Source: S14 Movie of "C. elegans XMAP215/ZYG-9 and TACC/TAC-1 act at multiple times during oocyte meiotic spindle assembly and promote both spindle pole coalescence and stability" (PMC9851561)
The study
The authors use fast-acting temperature-sensitive alleles of zyg-9 (XMAP215 family) and tac-1 (TACC family), microtubule regulators, and change temperature during live imaging to ask when these proteins are needed in oocyte meiotic spindle assembly. Oocytes lack centrosomes.

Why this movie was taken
It shows one zyg-9(or1984ts) oocyte in meiosis I, filmed in utero in a whole immobilised worm by spinning disk confocal. It was kept at 15°C (permissive), then shifted to 26°C (restrictive) at the multipolar stage, before a bipolar spindle forms. An orange sphere, an added graphic, marks the upshift. GFP::ASPM-1 (cyan) marks spindle poles; mCherry::H2B (magenta) marks chromosomes. Single panel, Imaris 3D rendering of z-stacks (20 µm deep, 1 µm steps), one every 10 s, played at 5 frames per second; about 70 frames, from nuclear envelope breakdown to the onset of spindle shortening. No clock is printed. Scale bar 1 µm.

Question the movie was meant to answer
How does the ASPM-1 signal behave around the chromosomes before and after the temperature upshift, in number, size, brightness and position?

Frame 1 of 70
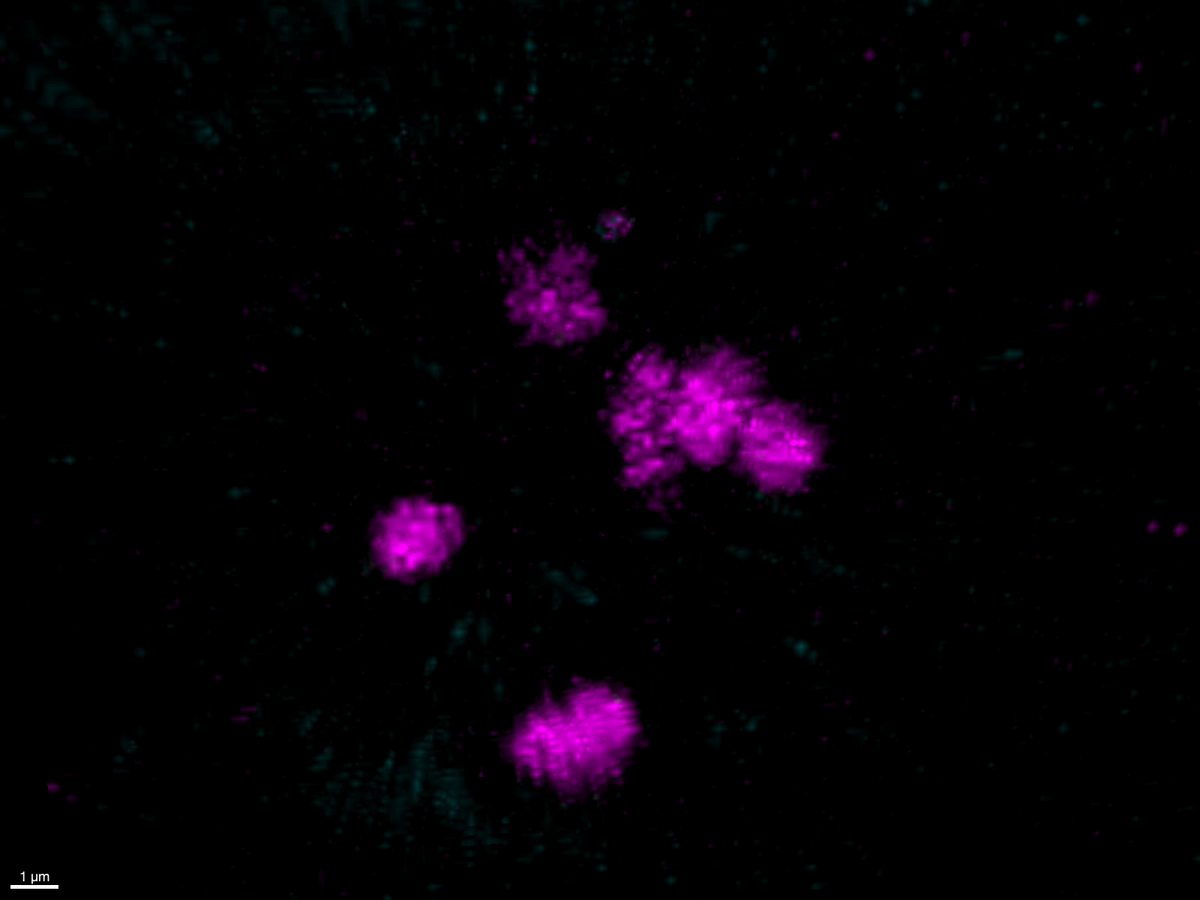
This oocyte is at the very start of meiosis I, around nuclear envelope breakdown, and has not yet begun to build recognisable spindle poles. Its mCherry::H2B-labelled chromosomes lie scattered over roughly 10 µm: three lone bodies and a cluster that looks like three more, consistent with the six bivalents of C. elegans, each a pair of homologs held together by a crossover. GFP::ASPM-1 appears only as faint specks and streaks with no bright focus beside any chromosome, so microtubule minus ends are probably not yet gathered in detectable amounts.

Without centrosomes, the oocyte must organise its spindle from within. In wild-type oocytes, microtubules first form a cage-like array under the disassembling envelope, with ASPM-1 along its bundles; ASPM-1 then becomes restricted to many small foci that coalesce into two poles while the bivalents congress between them [PMC7328010]. ZYG-9 is an XMAP215-family protein that works with TAC-1. Its relatives promote microtubule growth, yet its knockdown in these oocytes raises spindle microtubule levels and leaves pole foci unable to coalesce stably [PMC7328010].

No upshift marker is present, so the oocyte is still at 15°C, where mutant ZYG-9 should function. Inactivating it at the multipolar stage will test whether ZYG-9 is still needed for early foci to coalesce and stay in two poles, or only for forming them.

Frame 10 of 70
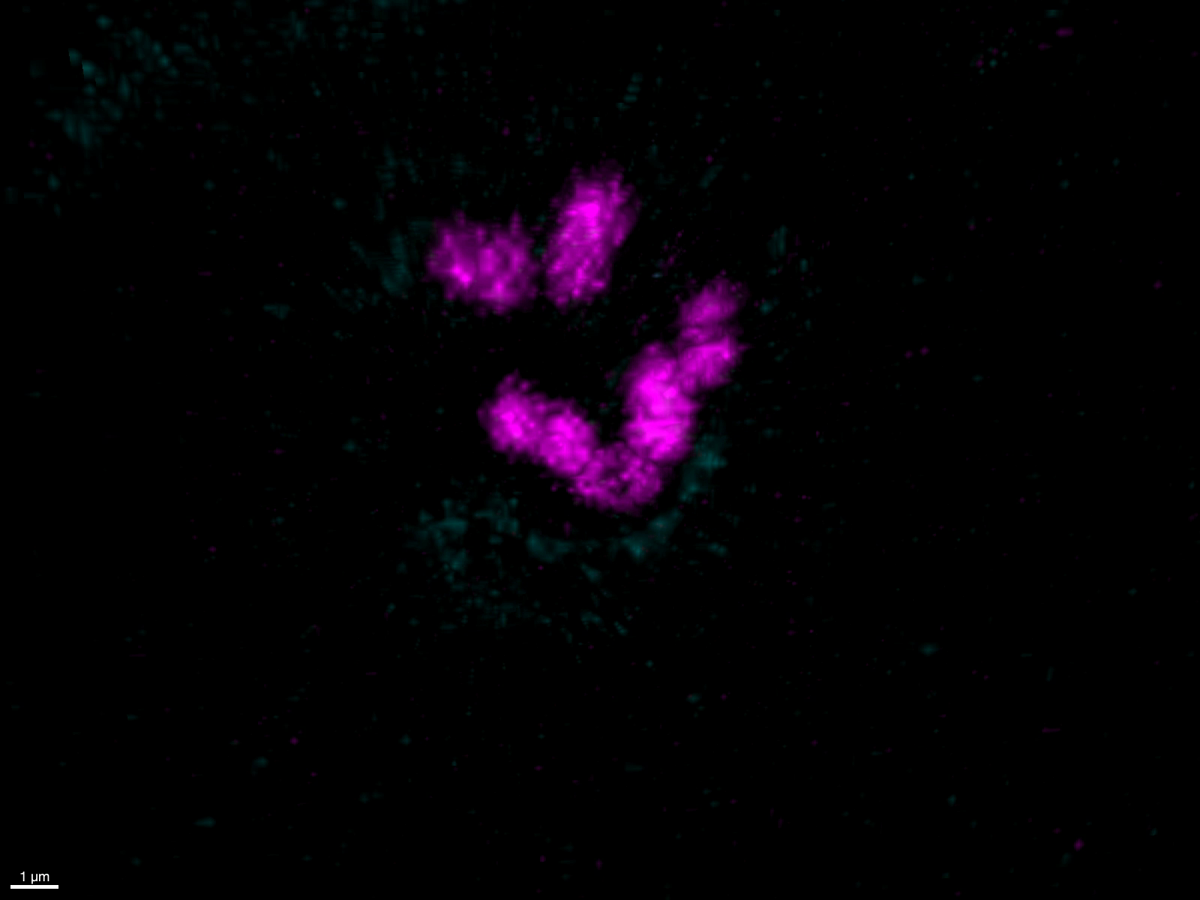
The oocyte is gathering its bivalents into a smaller volume, while ASPM-1 begins to collect around them. Over about 90 s the six bivalents, now countable and several visibly two-lobed, draw in from a spread of about 10-11 µm to about 7 µm, with fluctuations of a few micrometres on the way. Most of the inward movement comes from the outlying bivalents, with some rotation of the group.

GFP::ASPM-1 starts as shifting, faint patches, then by this frame forms a dim, broken arc just outside the lower bivalents, with another weak patch beside an upper one. Its position around rather than among the chromosomes fits the cage-like array lining the former nuclear space, although microtubules are not labelled here. At the cage stage ASPM-1 lies along whole microtubule bundles in normal oocytes [PMC7328010], so the arc probably outlines part of the cage and not yet a gathering of minus ends. The shrinking cage, or collapse of the nuclear space as the envelope disassembles, probably brings the bivalents together.

ASPM-1 is still diffuse, with no compact foci, so this precedes a clear multipolar stage. No upshift marker has appeared, so this remains assembly at 15°C.

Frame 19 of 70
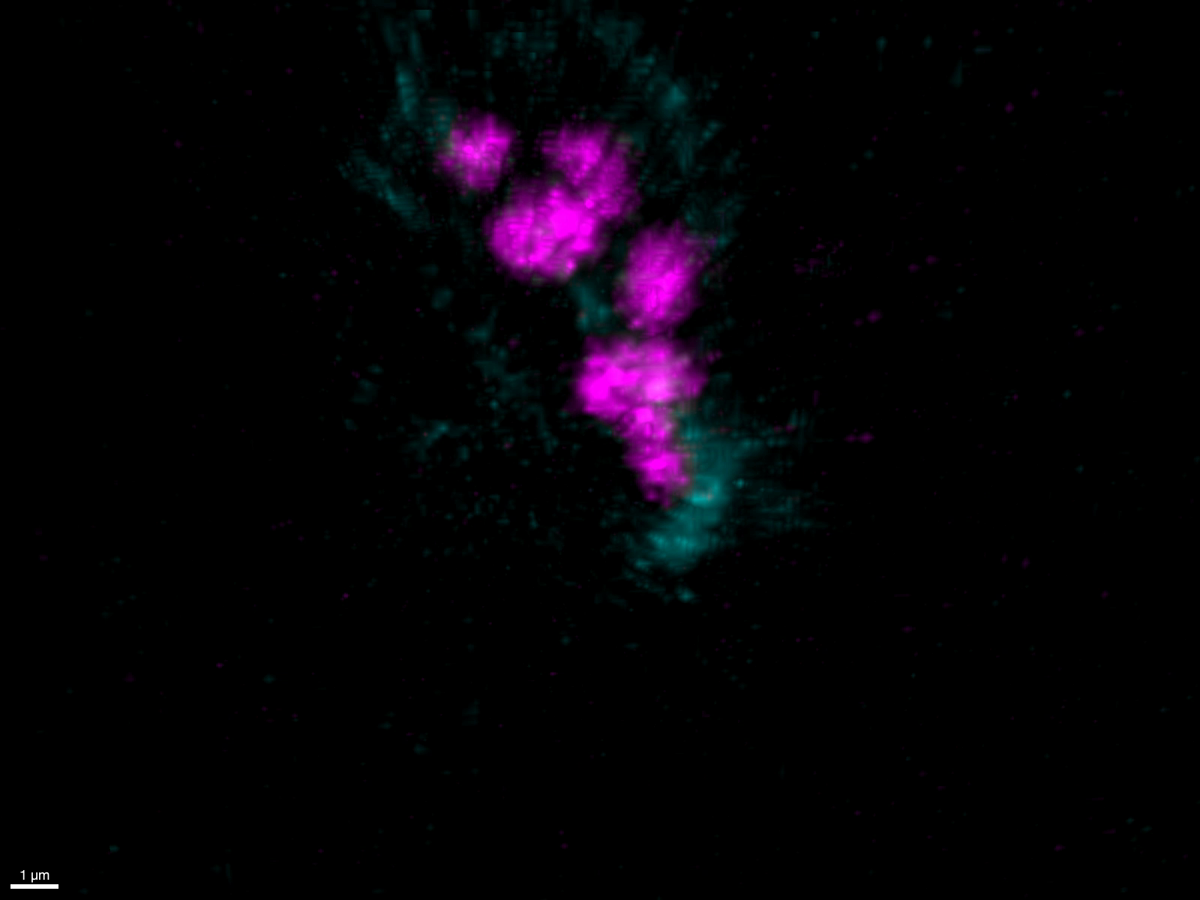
The oocyte is beginning to concentrate microtubule minus ends, and unevenly. Over these 90 s, part of the ASPM-1 arc below the bivalents gives way to a small patch near the lowest one; the patch persists, then broadens to about 3 µm and becomes the brightest ASPM-1 in the scene. The rest of the lower arc breaks up and dims, while looser ASPM-1 streaks spread around the upper bivalents and a weak patch appears between chromosomes. Minus ends are probably being captured and clustered by motors and crosslinkers as the cage reorganises, though local recruitment of ASPM-1 would look similar.

The bivalents shift from an open, curved group into a staggered column spanning about 8-9 µm. They therefore did not keep compacting, which weakens my simple shrinking-cage explanation; microtubules probably now push and pull them individually.

The large patch is still ragged, so it is an early pole precursor rather than a mature pole. No upshift marker has appeared, so this clustering occurred at 15°C.

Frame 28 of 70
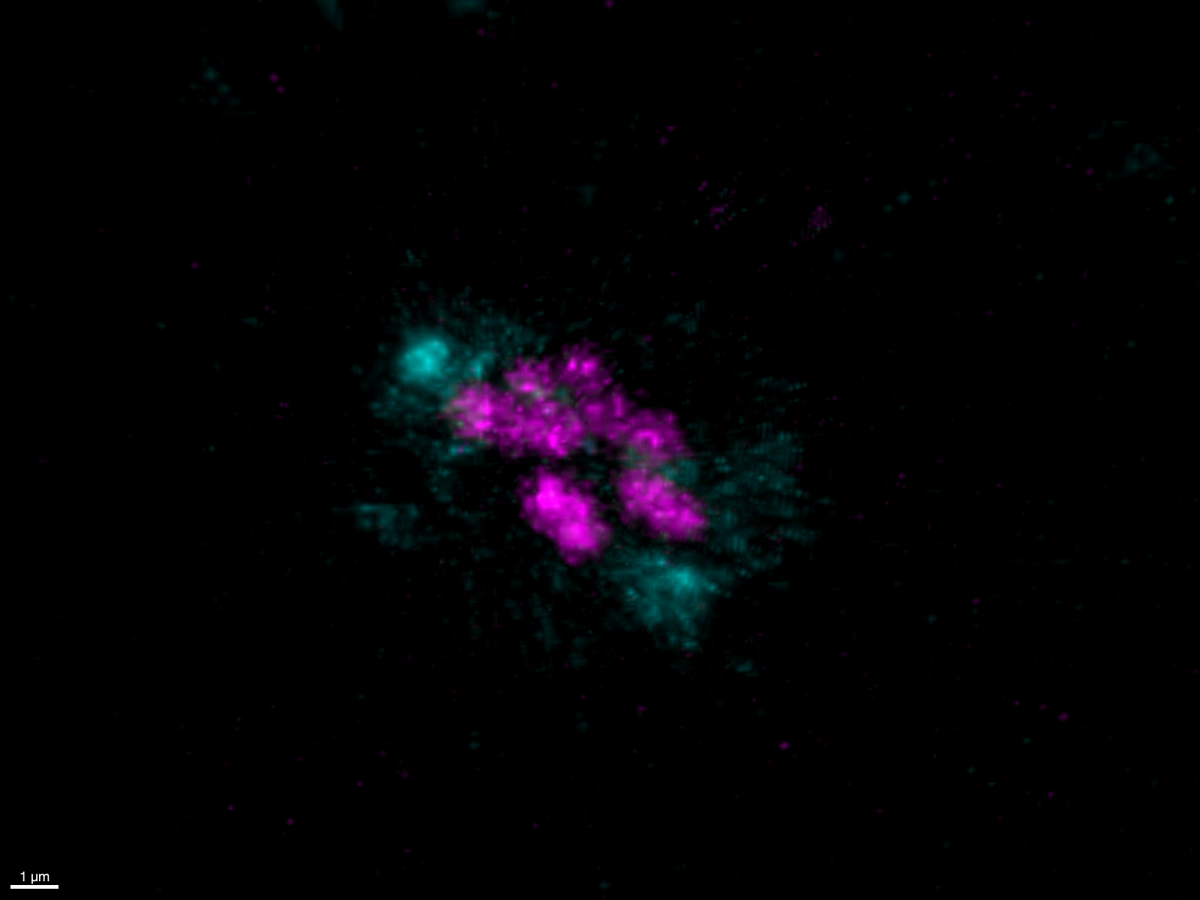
The oocyte is now entering a multipolar stage, with a second pole precursor forming opposite the first. Loose ASPM-1 around the upper bivalents first outlines a vault about 4 µm beyond them, brightest at its apex. The vault then collapses toward the chromosomes within roughly 20 s, and its signal condenses into a focus about 1 µm across, now the brightest in the scene. Minus ends are probably being drawn together by motors and crosslinkers as the cage folds inward.

The older lower patch remains ragged, shrinking and broadening again, and weaker ASPM-1 patches flank the chromosomes on both sides, so bipolarity is not established. The two main foci lie about 7 µm apart, against about 10 µm before the vault collapsed.

The bivalents compact from 8-9 to about 6 µm, reviving the shrinking-cage explanation I had discounted, though individual pushing and pulling may also contribute. No upshift marker has appeared, so this focusing occurred at 15°C.

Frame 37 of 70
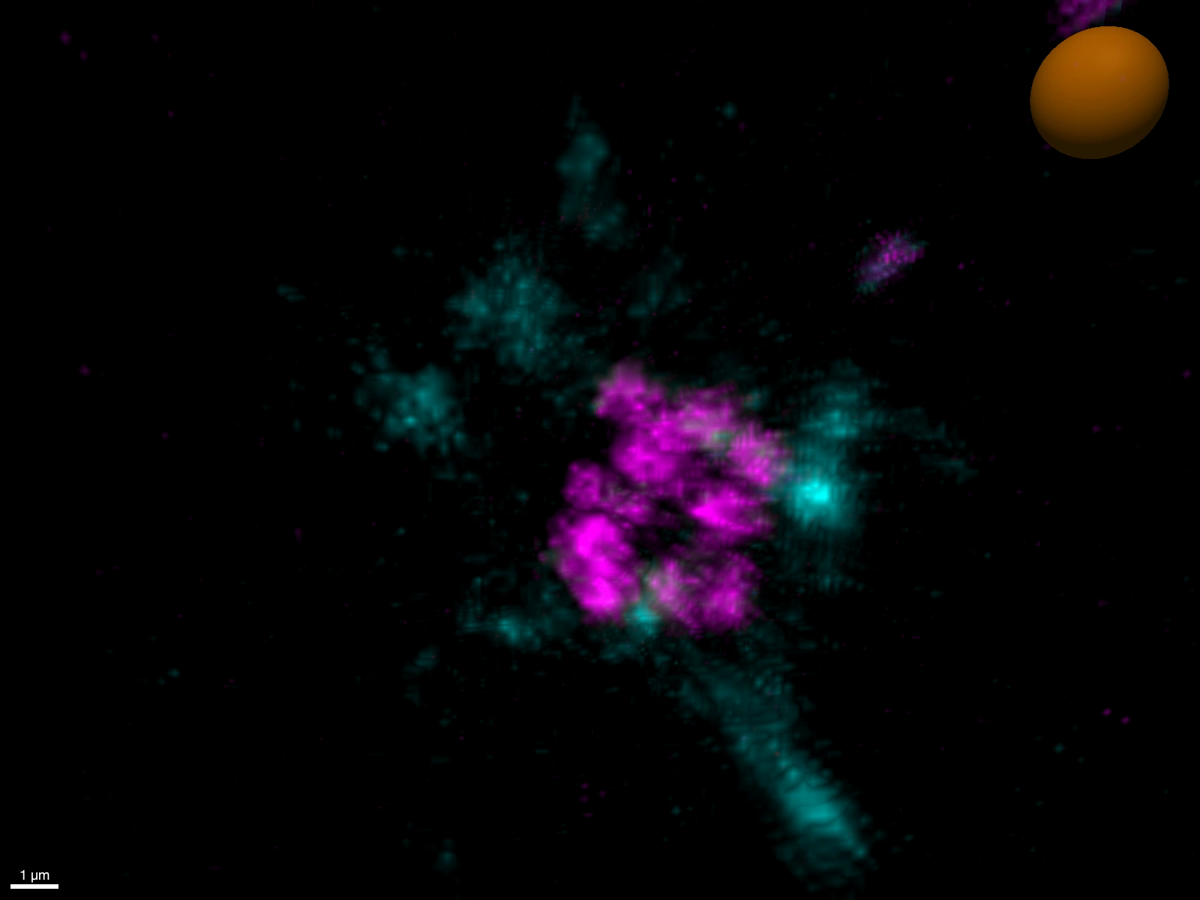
The oocyte is shifted to 26°C during this interval, with the marker appearing at frame 32 (310 s), and its pole precursors then stretch outward. Before the shift, ASPM-1 was resolving into three domains, a loose upper cluster, a growing flank patch and a fanned lower patch, so the upper focus I emphasised at frame 28 was transient. Meanwhile the bivalents drew into their tightest group so far, about 4.5-5 µm across.

The domains hold through the first frames carrying the marker. About 30 s after the shift, all three taper away from the chromosomes. By this frame, 50 s after it, the upper cluster has become three dim patches about 3-4 µm out, and the lower one a 5 µm arm brightest far from the bivalents. Only the flank focus is compact, bright and close. The bivalents stay grouped.

Minus ends are probably being pushed outward by sliding motors faster than they are drawn together. This need not report loss of ZYG-9: in the study's control oocyte, ASPM-1 also lies in tapering arms just before and after its own upshift, so stretched arms belong to the multipolar stage, and warming speeds microtubules and motors. The chromosomes look larger too, so movement in depth may exaggerate the stretching.

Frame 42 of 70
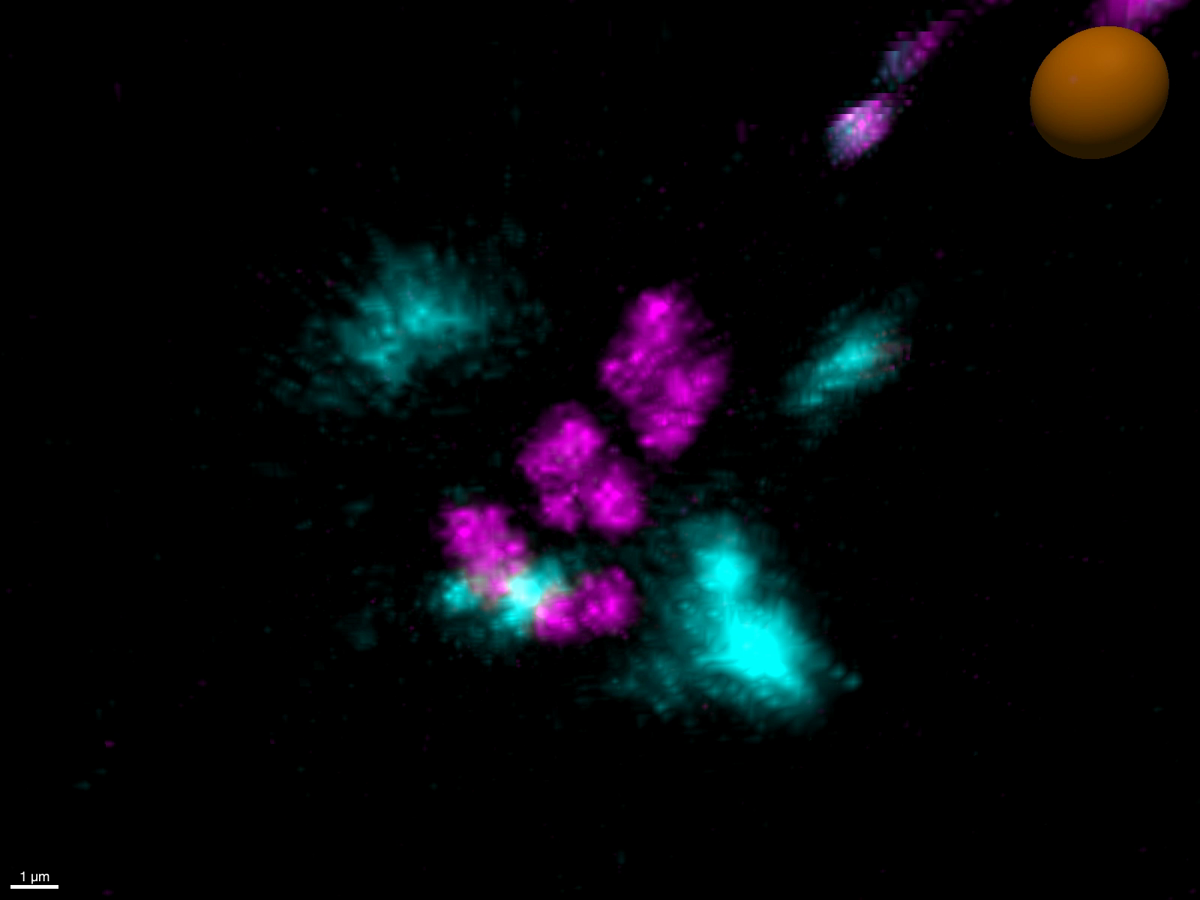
By 100 s after the upshift, this oocyte's ASPM-1 is coalescing, but into four domains rather than two poles. The long lower arm collapses to a compact patch within about 10 s, and the three upper patches merge into one broad cluster. The flank focus then splits: one part stays beside the upper bivalents, while the other moves toward the lower patch and joins it, forming the largest, brightest mass. A fourth domain brightens between the two lowest bivalents. The arm's rapid collapse means its stretching was transient, perhaps exaggerated by movement during the stack.

Minus-end clustering therefore continues after the upshift, probably through dynein and crosslinkers, though the split shows that foci are not stably held. The bivalents separate into distinct groups over about 7-8 µm, probably pulled by competing domains.

Multipolarity is not yet a defect. The study's upshifted control oocyte already had two dominant domains about 70-100 s after its shift, but normal oocytes take anywhere from 300 to 950 s to go from cage to bipolar spindle [PMC7328010]. A ZYG-9 defect would show as failure to reach or keep two poles.

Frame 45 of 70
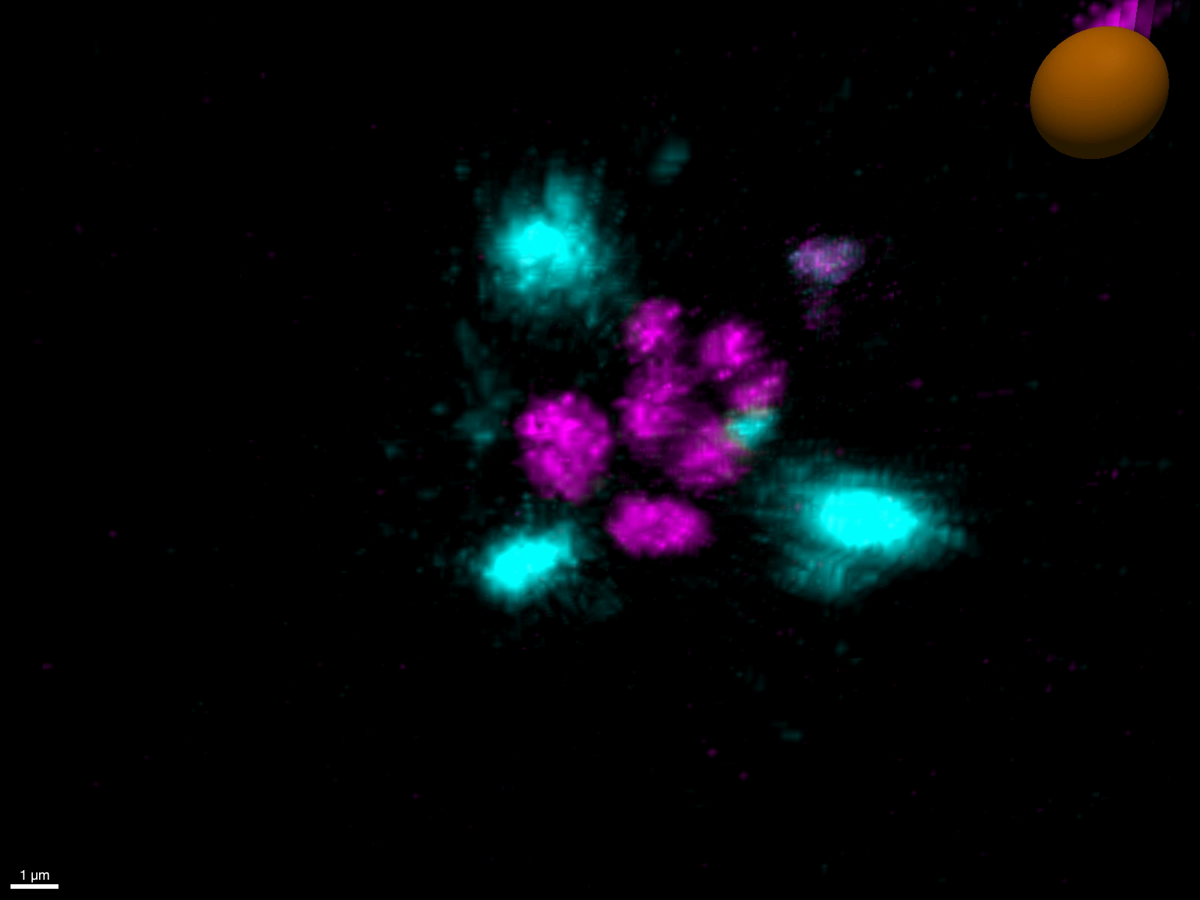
This oocyte's ASPM-1 is consolidating from four domains into three compact poles that surround the bivalents in a triangle, so assembly is moving toward a tripolar arrangement. Over 30 s the largest mass rounds up into a dense core with a halo fanning toward the chromosomes. The broad upper cluster tightens and brightens, and the patch between the two lowest bivalents becomes a discrete focus about 2 µm long outside them. The flank focus shrinks steadily to a remnant about 1 µm across against a bivalent, closer to the largest mass; its minus ends may be joining that pole or dispersing.

The bivalents regroup from 7-8 to about 5.5 µm, probably because they are now held between three more evenly matched poles, which lie roughly 6.5-9 µm apart.

Focusing therefore still works 130 s after the upshift. If the fast-acting allele is inactive by now, ZYG-9 is not acutely needed to gather minus ends, in line with single-pole oocyte spindles, which stay focused when ZYG-9 is removed [PMC9757581]. Whether three poles can resolve into two remains open.

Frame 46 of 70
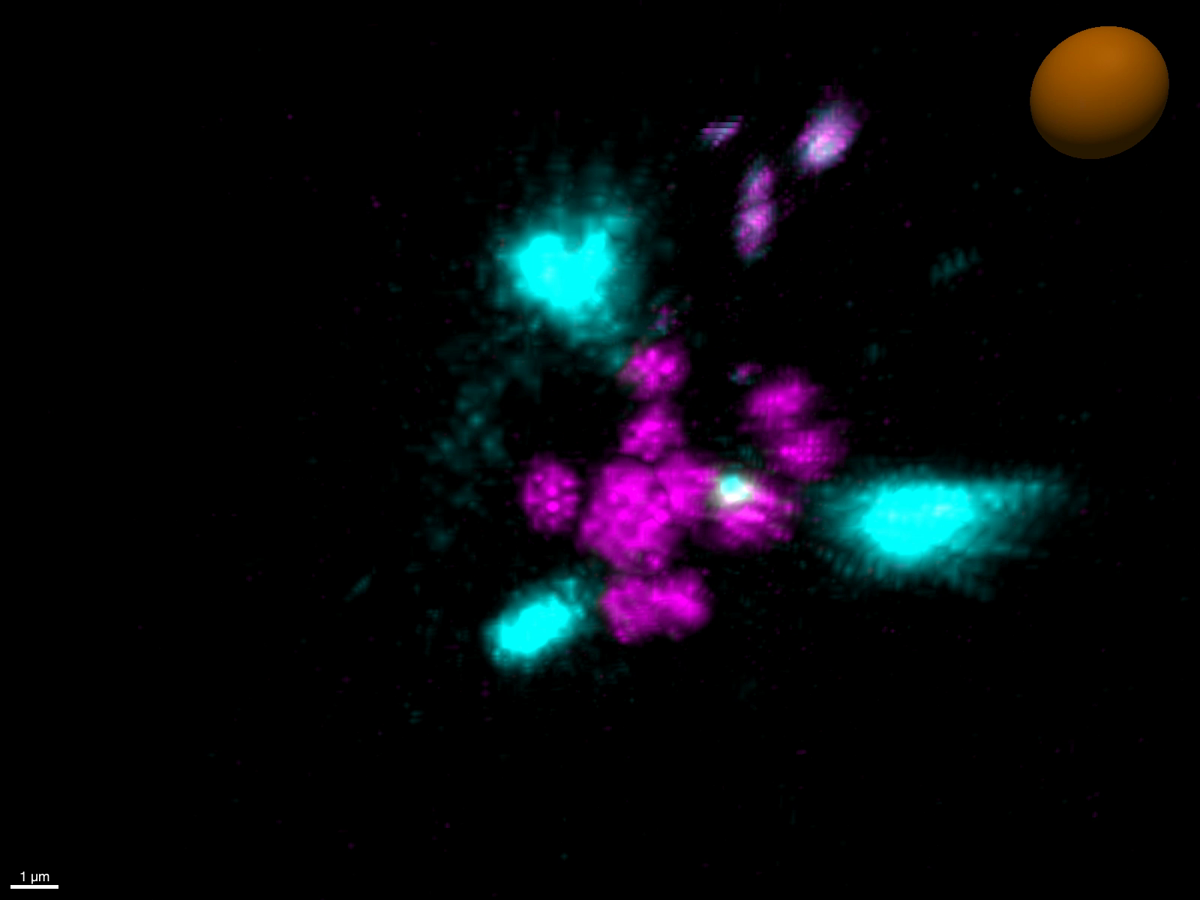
The oocyte keeps its three poles, and over these 10 s they strengthen rather than merge. The upper pole gains most: its dense ASPM-1 core widens from about 1.5 to more than 2 µm and becomes notched, as if clusters are still fusing. The pole with the fanned halo draws out away from the chromosomes and is still slightly the largest, while the lower one stays compact.

The flank remnant is no bigger, still under 1 µm, but brighter, and now overlaps a bivalent about 4 µm from the largest pole, up from 3 µm. This weakens my suggestion that it was joining that pole or dispersing; it may be a small, separately held cluster of minus ends.

The bivalents loosen from about 5.5 to 6.5 µm, and the lower pole sits farther from the other two. Outward sliding or uneven pulling could do this, but movement of the oocyte during the stack could contribute. ASPM-1 continues to accumulate after the upshift, with no sign yet of resolution into two poles.

